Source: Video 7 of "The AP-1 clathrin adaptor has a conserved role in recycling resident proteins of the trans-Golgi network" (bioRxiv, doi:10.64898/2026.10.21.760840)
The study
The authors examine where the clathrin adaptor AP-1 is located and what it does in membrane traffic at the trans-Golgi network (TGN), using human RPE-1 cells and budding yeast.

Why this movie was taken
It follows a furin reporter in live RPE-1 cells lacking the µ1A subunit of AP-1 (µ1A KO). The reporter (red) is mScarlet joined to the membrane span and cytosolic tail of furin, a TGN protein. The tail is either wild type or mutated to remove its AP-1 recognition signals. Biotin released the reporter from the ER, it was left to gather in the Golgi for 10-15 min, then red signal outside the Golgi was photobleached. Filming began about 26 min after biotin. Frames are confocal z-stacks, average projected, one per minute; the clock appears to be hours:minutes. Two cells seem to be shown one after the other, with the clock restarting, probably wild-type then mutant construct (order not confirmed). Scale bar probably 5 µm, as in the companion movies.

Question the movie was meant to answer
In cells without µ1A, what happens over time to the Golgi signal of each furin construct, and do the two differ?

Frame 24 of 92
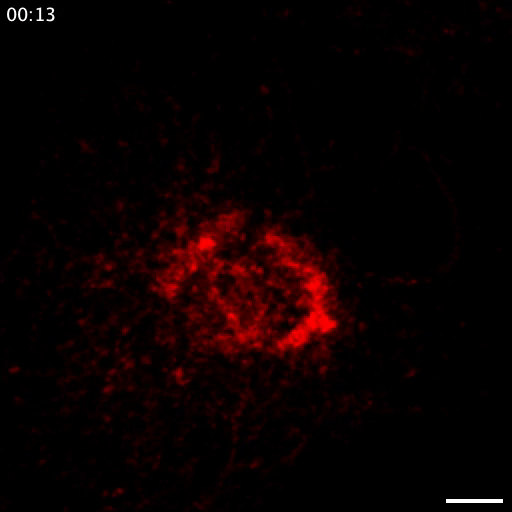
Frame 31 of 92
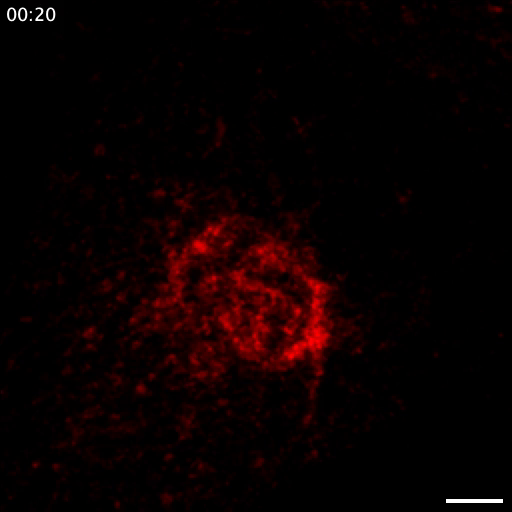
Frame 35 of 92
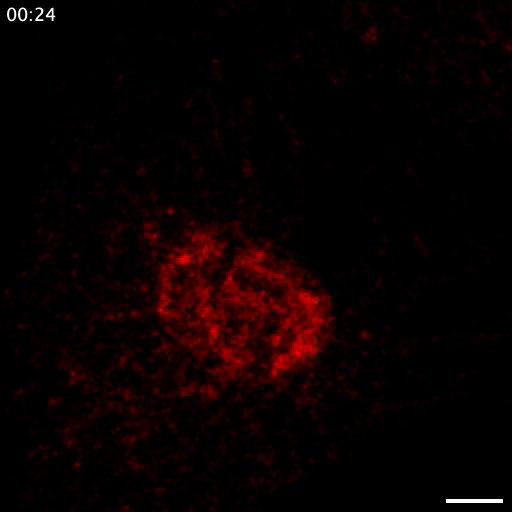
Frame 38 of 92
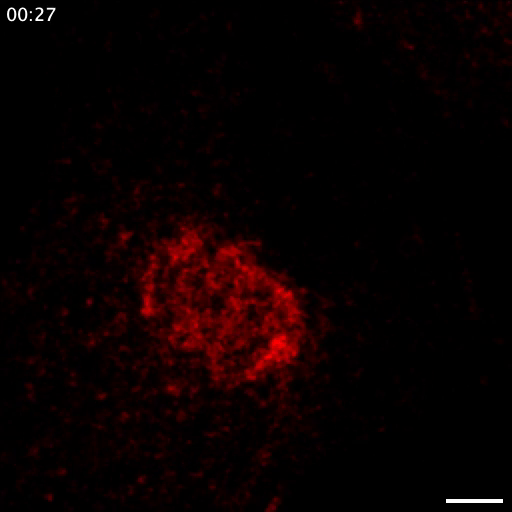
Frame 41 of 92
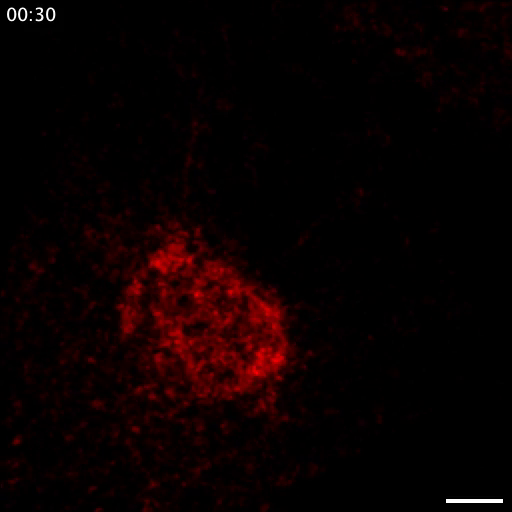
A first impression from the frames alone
The two furin tails behave alike at first, then part after about 14 minutes, even though both cells lack µ1A. Seen: both Golgis lose about 13-14% by 7 min. The wild-type construct then levels off near two-thirds of its start from about 23 min, while the mutant drains to 35-40% by about 30 min. If only µ1A-containing AP-1 read these signals, the curves should stay together. Inference: first exit does not depend on the signals here, but something that acts later still reads them. The lag is about long enough for cargo to reach endosomes and be returned, so retrieval by another adaptor is a good candidate. The mutation could also destroy a motif used by GGAs, PACS-1 or retromer-linked sorting. It is one cell per construct.

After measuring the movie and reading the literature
Normal furin lingers in AP-1-deficient Golgi after escape
In one filmed cell per reporter lacking a sorting protein called AP-1, normal and signal-mutated furin first left the Golgi at similar speed, then the normal one levelled off at about twice the mutant's final level, which the source paper already plots over 20 and 27 cells and attributes to recapture from the cell surface.

What is untested comes first: nothing in these movies, or in the parts of the paper I read, shows the normal furin tail reaching the surface and returning in cells without µ1A. The cause below is inferred.

What is seen rests on one cell per construct. Using an outline of the starting Golgi that follows the moving cell, both tails lose a similar share by 7 min (0.81 normal, 0.84 mutant left) and are still together at 13 min. The normal tail then stops declining near 0.65 while the mutant continues to 0.31. In 12 of 12 measuring versions the normal tail ends higher; in 11 a lasting gap opens at 15-18 min, in one at 8. Background subtraction keeps the gap (0.57 against 0.18) but makes the normal tail slightly lower than the mutant early and its plateau uneven. Saturated pixels also blur the first minutes. So the early curves are similar rather than proved identical. Bleaching and drift cannot make the late gap.

No other movie holds these constructs in knockout cells. In two of two construct pairs in normal cells, the curves part at once (0.97 against 0.64 and 0.98 against 0.79 at 7 min).

The source paper already reports the finding. Figure 8C pools 20 and 27 knockout cells: curves overlap for about 6 min, separate from about 8, and end near 0.50 and 0.28. The later split here is this pair's timing, not a general 14-minute lag. The authors state the equal early rate and higher final level, and propose that the normal tail, whose uptake signals overlap its AP-1 signals, is probably internalised and returned.

I hold that explanation at about 65%. Mutant furin does reach the surface, shown in normal cells only. The first reader's argument, that the curves should stay together if only AP-1 reads the signals, overlooks the surface adaptor AP-2, which reads overlapping signals. Residual AP-1 is unlikely.

Evidence against a simple form: transferrin receptor is also endocytosed, yet its Golgi signal falls to 0.21-0.26 in the one knockout film and about 0.1 in the 11-cell average. Uptake alone may not suffice; an AP-1-independent return step, or nearby endosomes counted as Golgi, may contribute. Furin's return from endosomes is itself known. Filming the normal tail with endocytosis blocked would decide.

The observation is confirmed, already plotted and already explained, so interest is low.

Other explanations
1. Another endosome-to-TGN sorter (PACS-1 route, retromer, GGAs, AP-5) reads the wild-type tail without need of surface uptake: about 20% as the main cause; also possible as a second step after uptake. For: TfR contrast and early average split. Against: no direct evidence; Hirst 2012 argues PACS-1 is not the acidic-cluster adaptor. Untested.
2. Endocytosed reporter in juxtanuclear endosomes counted as Golgi: about 8% as the whole cause, and a likely contributor. For: the wild-type outline looks filled and hazy late, CV inside it falls from 0.62 to about 0.5. Against: ring visible at frame 46; gap survives background subtraction. The hole-to-bright test did not discriminate. It still needs uptake of the wild-type tail.
3. Residual AP-1 (µ1B): about 3%. µ1B is not detected once µ1A is lost (text of) and Golgi gamma1 is absent.
4. Load, ribbon shape, saturation or bleaching in single cells: can shift this pair's timing; under 5% as the cause, since the 20- and 27-cell averages separate with SEM bars clear of each other.

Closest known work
Nearest: the source preprint itself, identical finding, plotted and explained; nothing is left as new in the observation. What stays open is only the identity and place of the returning step.
Nearest other paper opened: PMC11425283 (passages), which summarises that YKGL binds AP-2 and that the acidic cluster drives uptake and endosome-to-TGN return of furin. Same signals and route; no µ1A KO or exit curves in the passages read.
PMC3485558 (opened, passages): acute AP-1 loss depletes furin and CPD from clathrin vesicles; GGA2 loss of 2-fold or more was limited to three hydrolase receptors.
PMC11567898 (opened, passages): µ1A KO delays TGN exit of TfR cargo; no furin passage returned.
PMC9988951 (opened, passages): review; furin escapes to endosomes and cycles.
PMC12981473 (opened, passages): a furin-like acidic cluster in another protein binds µ1 and µ2.
PMC2156176 (Mallet and Maxfield 1999) and PMC3124371 (Chia 2011), on furin return to the TGN: could not be opened. PMC5806898 (AP-5 retrieval): search abstract only.

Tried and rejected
Per-frame Otsu masks: swell as the wild-type cell dims and hide loss (wild type 0.73-0.76 at the end), so a drift-following fixed outline was used. Hole-versus-ribbon ratio to detect endosome signal in the wild-type Golgi: rises in control films too, from deformation and drift, so uninformative. Granularity outside the Golgi: 0.07-0.10 late in all four furin cells, no discrimination. Max-channel TfR curves in a check mix in GalNAc-T2 and are invalid; replaced by blue-channel TfR under the green mask. Video 8 wild-type dip near 20 min also shows in whole-field signal (0.82), so it looks like a focus change.

